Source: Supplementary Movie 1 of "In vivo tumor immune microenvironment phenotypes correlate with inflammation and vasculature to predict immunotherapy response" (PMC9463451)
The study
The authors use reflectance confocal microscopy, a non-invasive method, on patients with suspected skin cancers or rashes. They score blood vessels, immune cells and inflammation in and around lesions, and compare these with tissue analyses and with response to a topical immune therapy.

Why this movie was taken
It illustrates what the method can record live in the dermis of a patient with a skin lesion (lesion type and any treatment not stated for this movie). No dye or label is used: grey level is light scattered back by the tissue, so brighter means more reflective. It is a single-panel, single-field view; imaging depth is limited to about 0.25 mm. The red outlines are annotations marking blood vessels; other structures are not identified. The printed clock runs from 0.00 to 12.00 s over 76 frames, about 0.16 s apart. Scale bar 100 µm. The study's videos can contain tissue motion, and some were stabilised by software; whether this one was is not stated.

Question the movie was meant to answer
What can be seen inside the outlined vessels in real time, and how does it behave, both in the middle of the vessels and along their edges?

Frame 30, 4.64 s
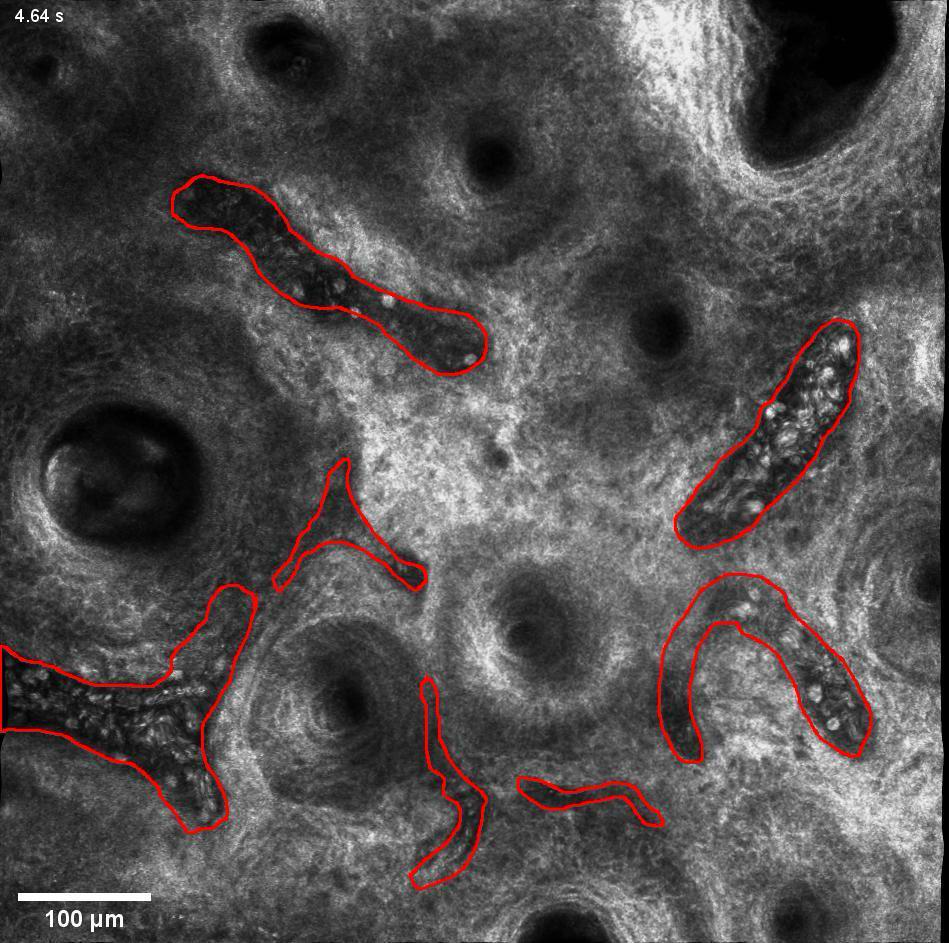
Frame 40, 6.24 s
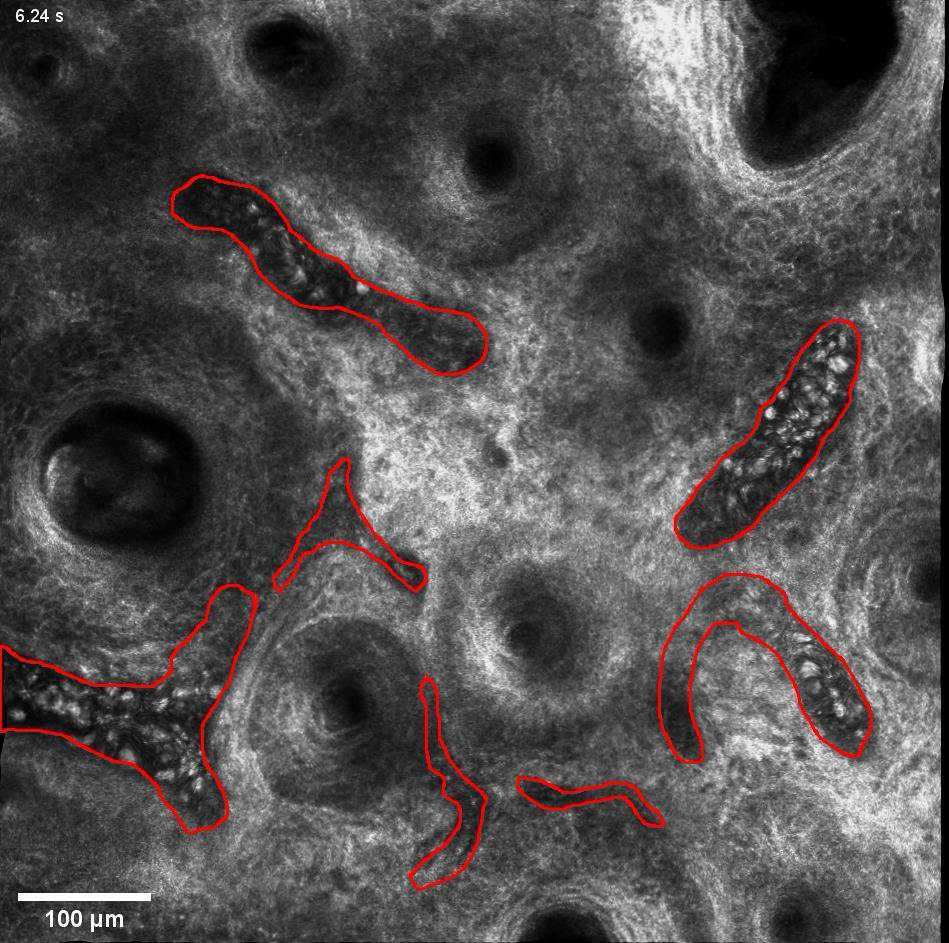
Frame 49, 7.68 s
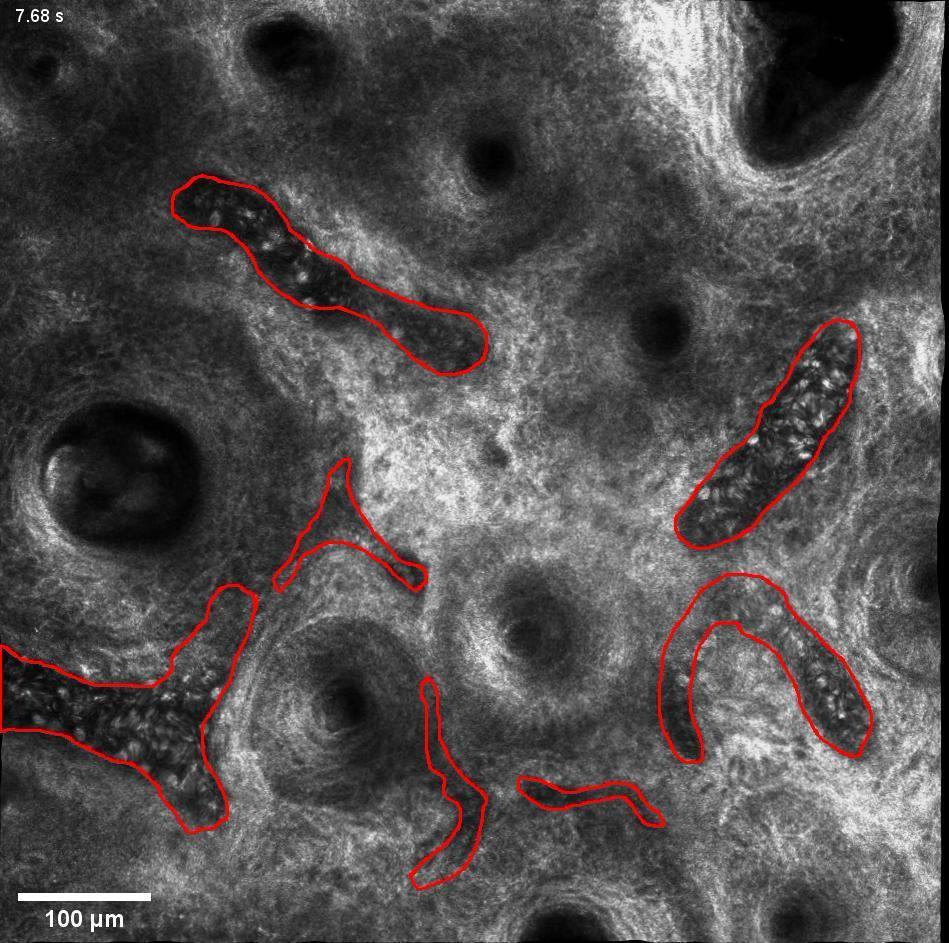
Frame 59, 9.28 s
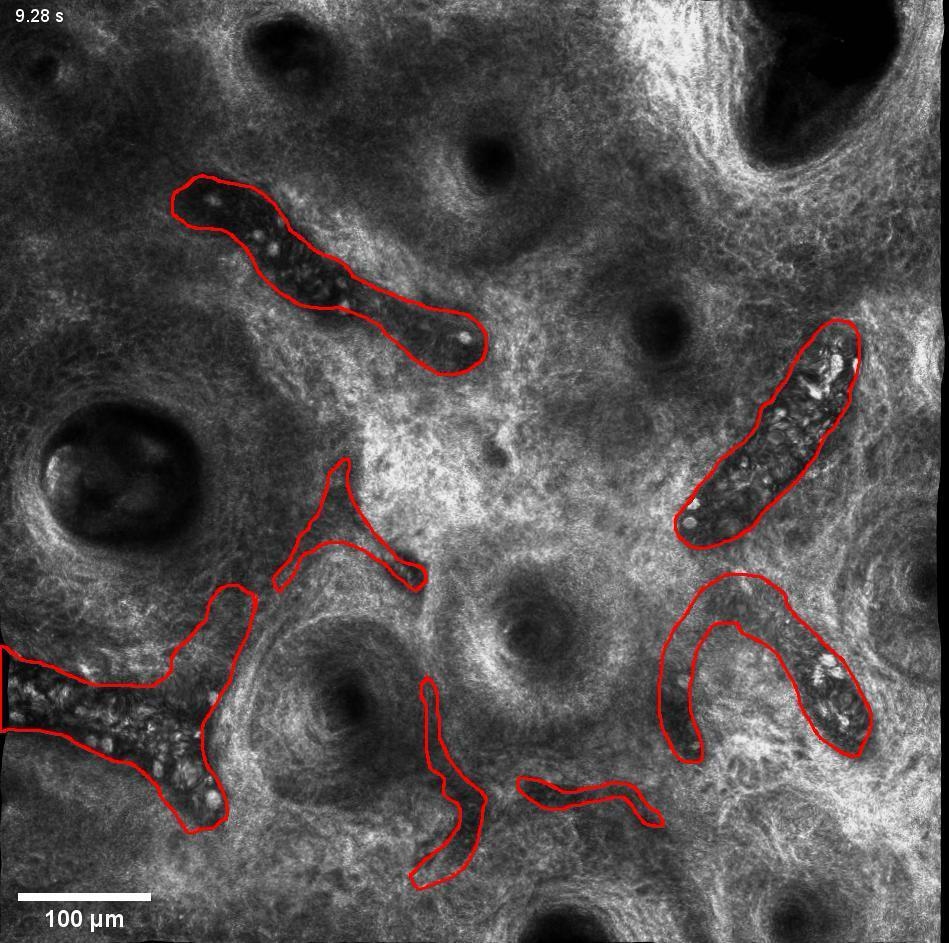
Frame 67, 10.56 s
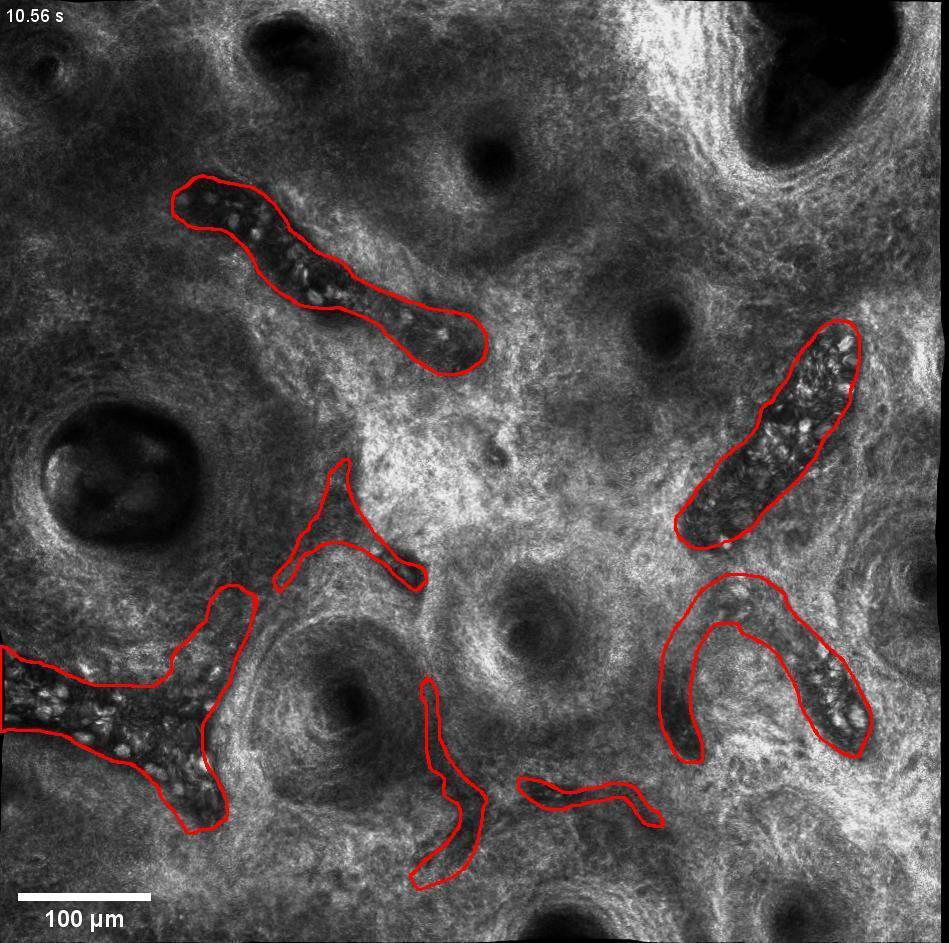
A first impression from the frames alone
Wall-held cells let go in two clusters, in separate vessels at nearly the same times. Seen (tracked in the notes): the upper-left stalled cell releases at about 6.4 s. The oblique vessel's 7 s holder and the body at the arched bend both shift at about 7.0-7.2 s. A second set follows: the oblique pair is lost after 9.60 s, the branched wall cell after about 9.8 s, the upper-left pauser steps off after 9.92 s, and the arched pair moves after about 10.2 s. Inference: if bonds failed independently, release times should scatter. Clustering suggests a shared cause, such as a rise in flow or shear (breathing, vasomotion, probe pressure) or a small focus shift that makes held cells seem to leave. The notes explained the oblique release by a local collision, and this offers an alternative. There are few events, and some are losses of identity rather than observed releases, so chance is not excluded.

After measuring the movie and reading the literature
No reliable shared release of wall-held vessel cells
White-blood-cell-like bodies held on vessel walls in a patient's skin stop and go, but only 3 of the 7 claimed release events are clean, and counting all held bodies in four vessels gives no reliable sign that they let go together, though a small shared effect around 6-7 seconds cannot be excluded.

Limits first: shear, pulse and breathing could not be tested, true flow speed cannot be read at 6 frames per second, and the paper's other two movies are crops of this recording, so nothing here is replicated.

In living skin, white-blood-cell-like bodies (identity inferred) cling to the vessel wall, pause, creep and leave. The first reader thought those in four vessels let go in two bursts, near 6.4-7.2 s and 9.6-10.2 s, from a common cause.

Three of the seven named events are clean steps. An upper-left body waits at a narrowing for frames 37-40 and steps off at 6.4 s, having already crept there. The long-held oblique body starts sliding along the wall at 7.2 s, soon after another touched and passed it. A third steps off near 10.0 s. The other four are creep, small shifts, lost identity or not traceable.

I then counted bright bodies held near the wall: 132 losses in 735 observations. The first window has 15 losses in 52, the second 14 in 102, with 0.177 per frame elsewhere. Pooled, the windows do not differ from the rest (z=0.36; power 0.91 for an added 0.10). The second burst is absent. The first is a mild excess in three of four vessels (uncorrected p=0.042), but a window this high appears somewhere in 30% of shuffles, and power there alone is only 0.60. Vessels were not synchronous (p=0.53).

Some measurements lean the other way. The largest tissue changes fall at frames 58-61, 40-41 and 45-46 and are not mended by in-plane warping, suggesting depth changes. Losses are more frequent at the ten worst steps (28/107 v 104/628), though the step-by-step correlation is not significant (p=0.14). A mid-lumen proxy is slightly low in all four vessels in the first window (p=0.12) and lower in the second (p=0.04, mainly one vessel). Yet the second window has fewer losses, not more.

The source paper labels cells in the oblique vessel temporarily adherent or rolling and quantifies trafficking density; I found no release timing. Fig. S1 could not be displayed. The nearest outside paper opened, PMC10587353, already shows stop-and-go rolling beside stationary cells in inflamed human mucosa.

I conclude that stop-and-go rolling, without a demonstrated shared trigger, fits best (about 75%). Whether releases are truly independent is untested. A shared disturbance at 6.2-7.3 s remains possible (about 8%).

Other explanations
(1) Small depth or focus changes making cells seem to leave or be lost (about 14% as main source of apparent grouping). For: largest tissue changes at 58-61, 40-41 and 45-46, not mended by in-plane warping; more losses at the ten worst steps (28/107 v 104/628). Against: correlation p=0.14; upper-left and oblique cells visibly travel on; the oblique pair survives the worst step, 59-60; the second window has no excess.
(2) Shared rise in flow or shear (about 8%). For: first-window loss up in 3 of 4 vessels; mid-lumen correlation lower in 4 of 4 vessels there (p=0.12-0.17) and 3 of 4 in the second window (p=0.03-0.04). Against: the window with the stronger dip has fewer losses; no synchrony; no phase relation at tested periods of 10-14 frames (p 0.17-0.58). The proxy is not speed.
(3) Registration error (under 3%): residual shifts are sub-pixel, steps are about 10-15 px.
For the oblique release alone, a local collision is about as likely as not: contact f41-43, departure f46-47, one case, 2-3 frames' lag; untested.

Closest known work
PMC10587353 (passages opened), nearest outside paper: label-free real-time imaging in human oral mucosa. Same: stop-and-go rolling (11 +/- 6 um/s) beside nearly stationary leukocytes in inflamed tissue. Differs: site and optics; no cross-vessel release timing in the passages returned.
PMC9463451 (source, passages opened): same recording; adherent, rolling and crawling leukocytes.
PMC6164176 and PMC7013535 (abstracts only): counts of rolling and adhered leukocytes in human sepsis; stochastic bond model for rolling.
Left as new: only the suggestion of clustered release, which is not established here. Searches for synchronous or pulsatile release found no matching report, but were limited.

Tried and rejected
First tracker caught static matrix texture; second gave fragmented tracks and no power; replaced by the held-peak persistence test. Its first power figure (0.88) pooled both windows; a check gives each window separately, and the first alone has only 0.60. My earlier statement that no mid-lumen change was shared by all four vessels in either window was wrong for the first window: all four are slightly lower, not significantly. Pulse or breathing periods: inconsistent among vessels and possibly aliased. Phase locking at 10-14 frames: none found. Seed-following merged the arched pair and drifted off the branched cell; only steps confirmed by eye were used.

